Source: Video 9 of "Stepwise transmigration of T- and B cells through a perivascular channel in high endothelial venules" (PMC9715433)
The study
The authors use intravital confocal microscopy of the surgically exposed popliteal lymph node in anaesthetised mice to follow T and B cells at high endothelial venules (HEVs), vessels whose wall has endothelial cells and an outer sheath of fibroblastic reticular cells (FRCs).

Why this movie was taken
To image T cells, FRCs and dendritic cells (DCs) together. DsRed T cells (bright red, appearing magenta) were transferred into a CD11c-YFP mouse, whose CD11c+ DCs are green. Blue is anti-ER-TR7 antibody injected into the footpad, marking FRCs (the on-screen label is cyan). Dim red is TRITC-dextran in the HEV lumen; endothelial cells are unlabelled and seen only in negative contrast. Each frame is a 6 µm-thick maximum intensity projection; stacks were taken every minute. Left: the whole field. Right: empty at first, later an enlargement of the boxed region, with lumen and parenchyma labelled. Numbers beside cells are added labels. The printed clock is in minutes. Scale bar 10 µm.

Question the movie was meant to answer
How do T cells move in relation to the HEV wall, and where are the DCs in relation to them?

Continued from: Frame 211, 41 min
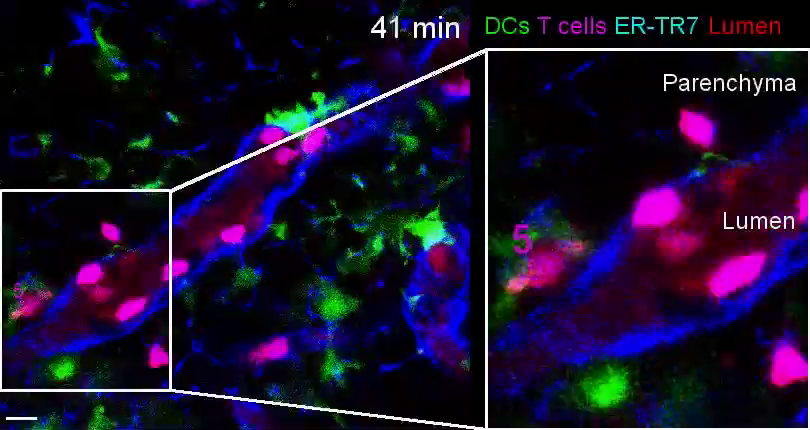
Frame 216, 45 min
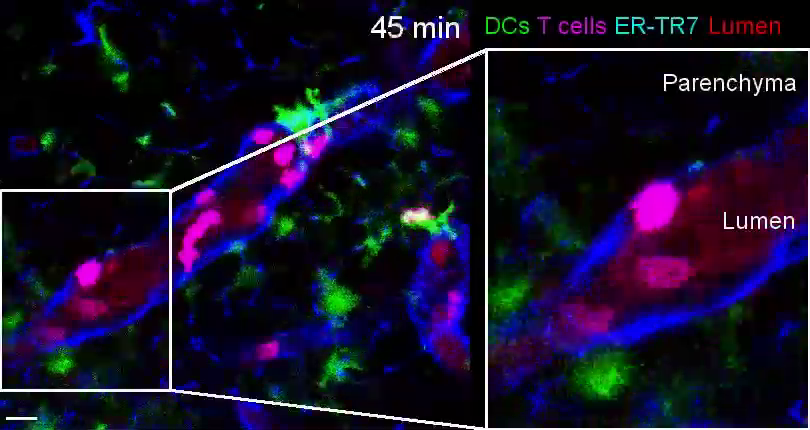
T cells pause at the shared exit again: T cell 5 moves another 7-8 µm away along the outer face by 42 min and leaves the field, and no other cell crosses the FRC sheath here. ER-TR7 stays continuous where it emerged.

The rounded T cell beside that site stays anchored but active. At 42-43 min it extends a tapered end along the wall, away from the exit and toward the small DC-associated spot, then draws it in and rounds up by 45 min. This fits a held cell probing its surroundings, probably within or beneath the endothelium. Its outer edge overlaps the ER-TR7 line, but it makes no outward advance.

T cells near the opposite wall keep changing position, becoming dimmer by 44-45 min as they probably move in depth. Farther along the HEV, others gather into an oblique chain.

At the neighbouring vessel, a T cell meets a large DC at 43 min and overlaps it through 45 min, so contact there is independent of this exit.

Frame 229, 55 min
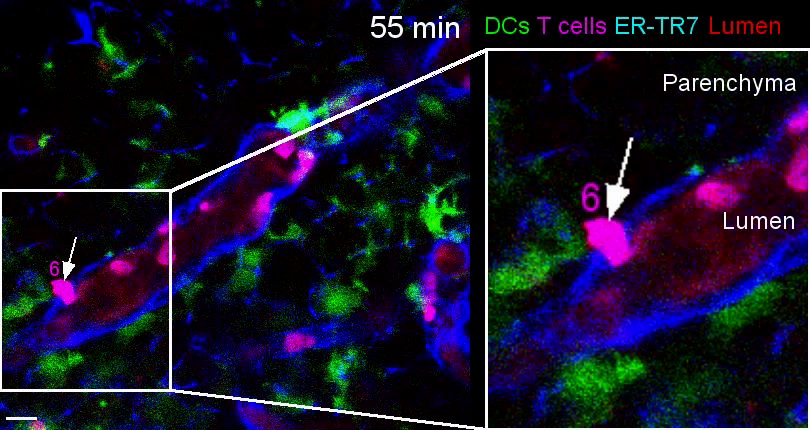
T cell 6 is crossing the FRC sheath after a long wait, and waiting takes far longer than passage. A rounded T cell stays within a few micrometres of the same place on the inner wall until 53 min, as one has since about 38 min. At 54 min its place is empty and T cell 6 lies against the inner sheath about 6 µm toward the narrow end; by 55 min it straddles the ER-TR7 line. They are probably the same cell, giving a wait of about 15 minutes, although a neighbour that merged with the resident earlier could be the one that moved. In other work lymphocytes stay for many minutes in endothelial pockets [PMC6581778]; the sideways shift suggests such a cell crawling to a permissive spot. Bright T-cell signal hides any gap beneath T cell 6. DC signal meets its outer front only at 55 min, perhaps through a depth shift rather than recruitment.

Unnumbered T cells may leave elsewhere at the narrow end. One is inside at 45 min and outside the opposite wall, against a DC, by 47 min. Another slides along the exit-side wall, overlies ER-TR7 at 50 min, lies beyond it at 51 min and is gone by 52 min. Depth changes could mimic both, but exit may not be confined to the shared spot.

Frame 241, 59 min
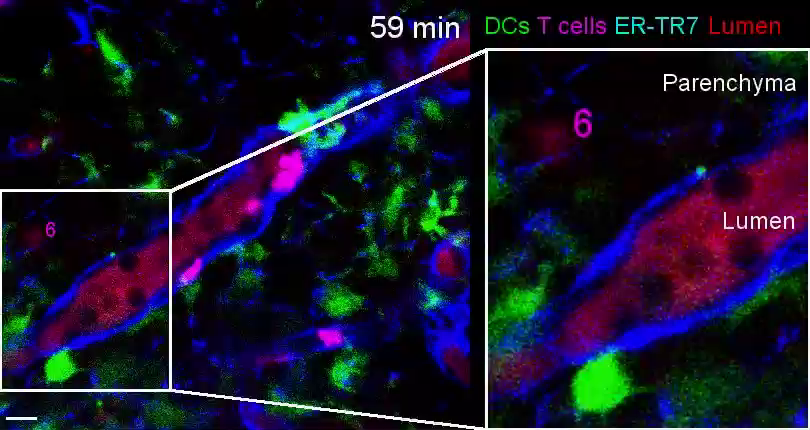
T cell 6 finishes crossing the FRC sheath, then speeds up in the parenchyma. At 56 min it is stretched outside with its inner end still on the ER-TR7 line; by 57 min it is round and free, having advanced only about 6 µm since 55 min. It then covers roughly 15 µm by 59 min and dims, probably leaving the slab. ER-TR7 is continuous behind it, again fitting recoil.

A DC process reaches the vacated exit at 56-57 min and is gone by 59 min. It may probe the site or only pass through the slab, but T cell 6 does not linger with it.

No labelled T cell remains in this stretch by 59 min, yet dark round spaces about 6 µm wide interrupt the brighter dextran. These are probably unlabelled leukocytes, so the HEV is not truly empty of traffic. Farther along the opposite wall, a T cell overlaps ER-TR7 from 56 to 59 min, without a resolved crossing.

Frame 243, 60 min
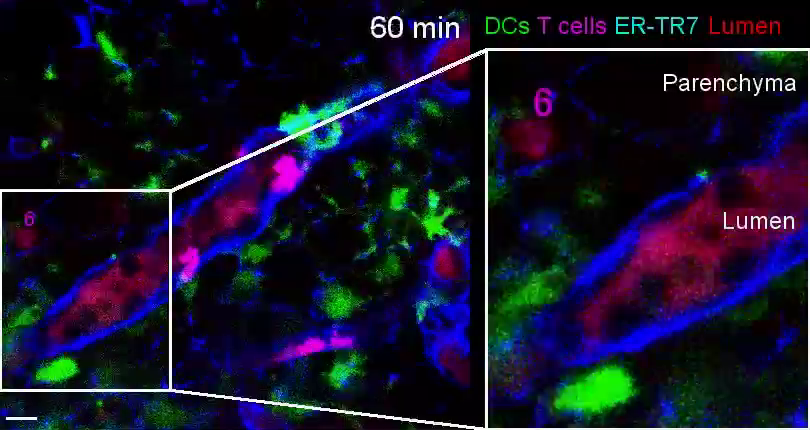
T cell 6 slows in the parenchyma after its burst away from the exit, moving only about 4 µm in this minute while becoming rounder and brighter. It therefore had not left the imaged slab at 59 min, as I suggested, but was probably near its edge. It shows no clear DC contact, so this pause need not mean antigen scanning.

No new T cell crosses the FRC sheath here, and ER-TR7 stays continuous at the vacated exit. Two of the dark spaces in the dextran hold their places and another appears toward the narrow end, which supports adherent unlabelled leukocytes. The DC below that end flattens and no longer clearly touches the sheath; dextran fades there too, so a depth shift could contribute.

Farther along, a T cell still overlaps ER-TR7 without resolved passage. In the neighbouring vessel, T-cell signal stretches about 25 µm along its axis, probably several aligned cells or fast movement during the scan.

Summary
Blood-borne T cells accumulate inside the HEV and then cross the FRC sheath singly or in quick succession to reach the parenchyma. At 0 min the sheath is nearly continuous around a few labelled T cells, with DCs already outside. T cells arrive and disperse in waves, most clearly near 20 and 27 min; they pause, crawl and change shape inside the sheath, and some turnover is probably detachment or movement in depth. Six numbered cells exit within about 5 µm of one another: T cell 1 at 20-21 min, T cell 2 at 28-31 min, T cells 3-5 as a train at 34-41 min, and T cell 6 at 54-57 min, after a lull. Unnumbered cells at the narrow end may leave elsewhere, at 21-22, 32-33 and 50-51 min and through the opposite wall at 45-47 min. Passage takes about one to three minutes, whereas the probable T cell 6 waited about 15. T-cell signal hides ER-TR7 beneath it, so no opening is seen directly, but ER-TR7 looks continuous again after each exit or train; small openings probably stretch and recoil. Emerging cells pass DCs within minutes. By 60 min this stretch holds no labelled T cells, though others remain farther along.

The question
The movie answers partly. T cells accumulate within the sheath, then repeatedly cross one short stretch of it, shown best at 20-21, 28-31, 34-41 and 54-57 min. At 39 min T cell 5 emerges while neighbours remain inside. DCs lie just outside before any numbered exit (0 min) and near the exit site, where T cells 1-5 touch or closely approach DC signal; for T cell 6 it is more variable. A probable exit through the opposite wall at 45-47 min also emerges against a DC. DCs also sit beside sheath where no exit is resolved, so proximity alone does not trigger crossing. Whether DCs guide exit is not tested. Unlabelled endothelium, 6 µm projections and minute sampling leave endothelial crossing and true contact uncertain.

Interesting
1. T cell 6 probably waited at the inner wall from about 38 to 53 min, then exited about 7 µm away. T cells may search beneath the endothelium for permissive sheath; in other work lymphocytes stay many minutes in endothelial pockets [PMC6581778]. Confidence is moderate, because a neighbour merged with it on the way; labelled endothelium and imaging every few seconds would show the layer and path.

2. T cells 3-5 crossed as a train, yet T cell 6 reused the site after about 15 minutes of apparent closure. A lasting weak point, held open briefly by traffic, could explain both; in a companion movie of the study, three T cells use one FRC spot at about 57, 106 and 139 min. Reuse is well supported, the mechanism is not. Super-resolution or electron microscopy of the same site could find a gap, and DC depletion or local CCR7-ligand blockade could test for a cue.

3. A compact CD11c-YFP-positive cell appeared inside the HEV only at 14 min. It may be a blood-borne DC precursor that paused, or a cell or process from another depth. Confidence is low, from one frame; faster imaging, transferred labelled precursors and intravascular antibody labelling would distinguish these.

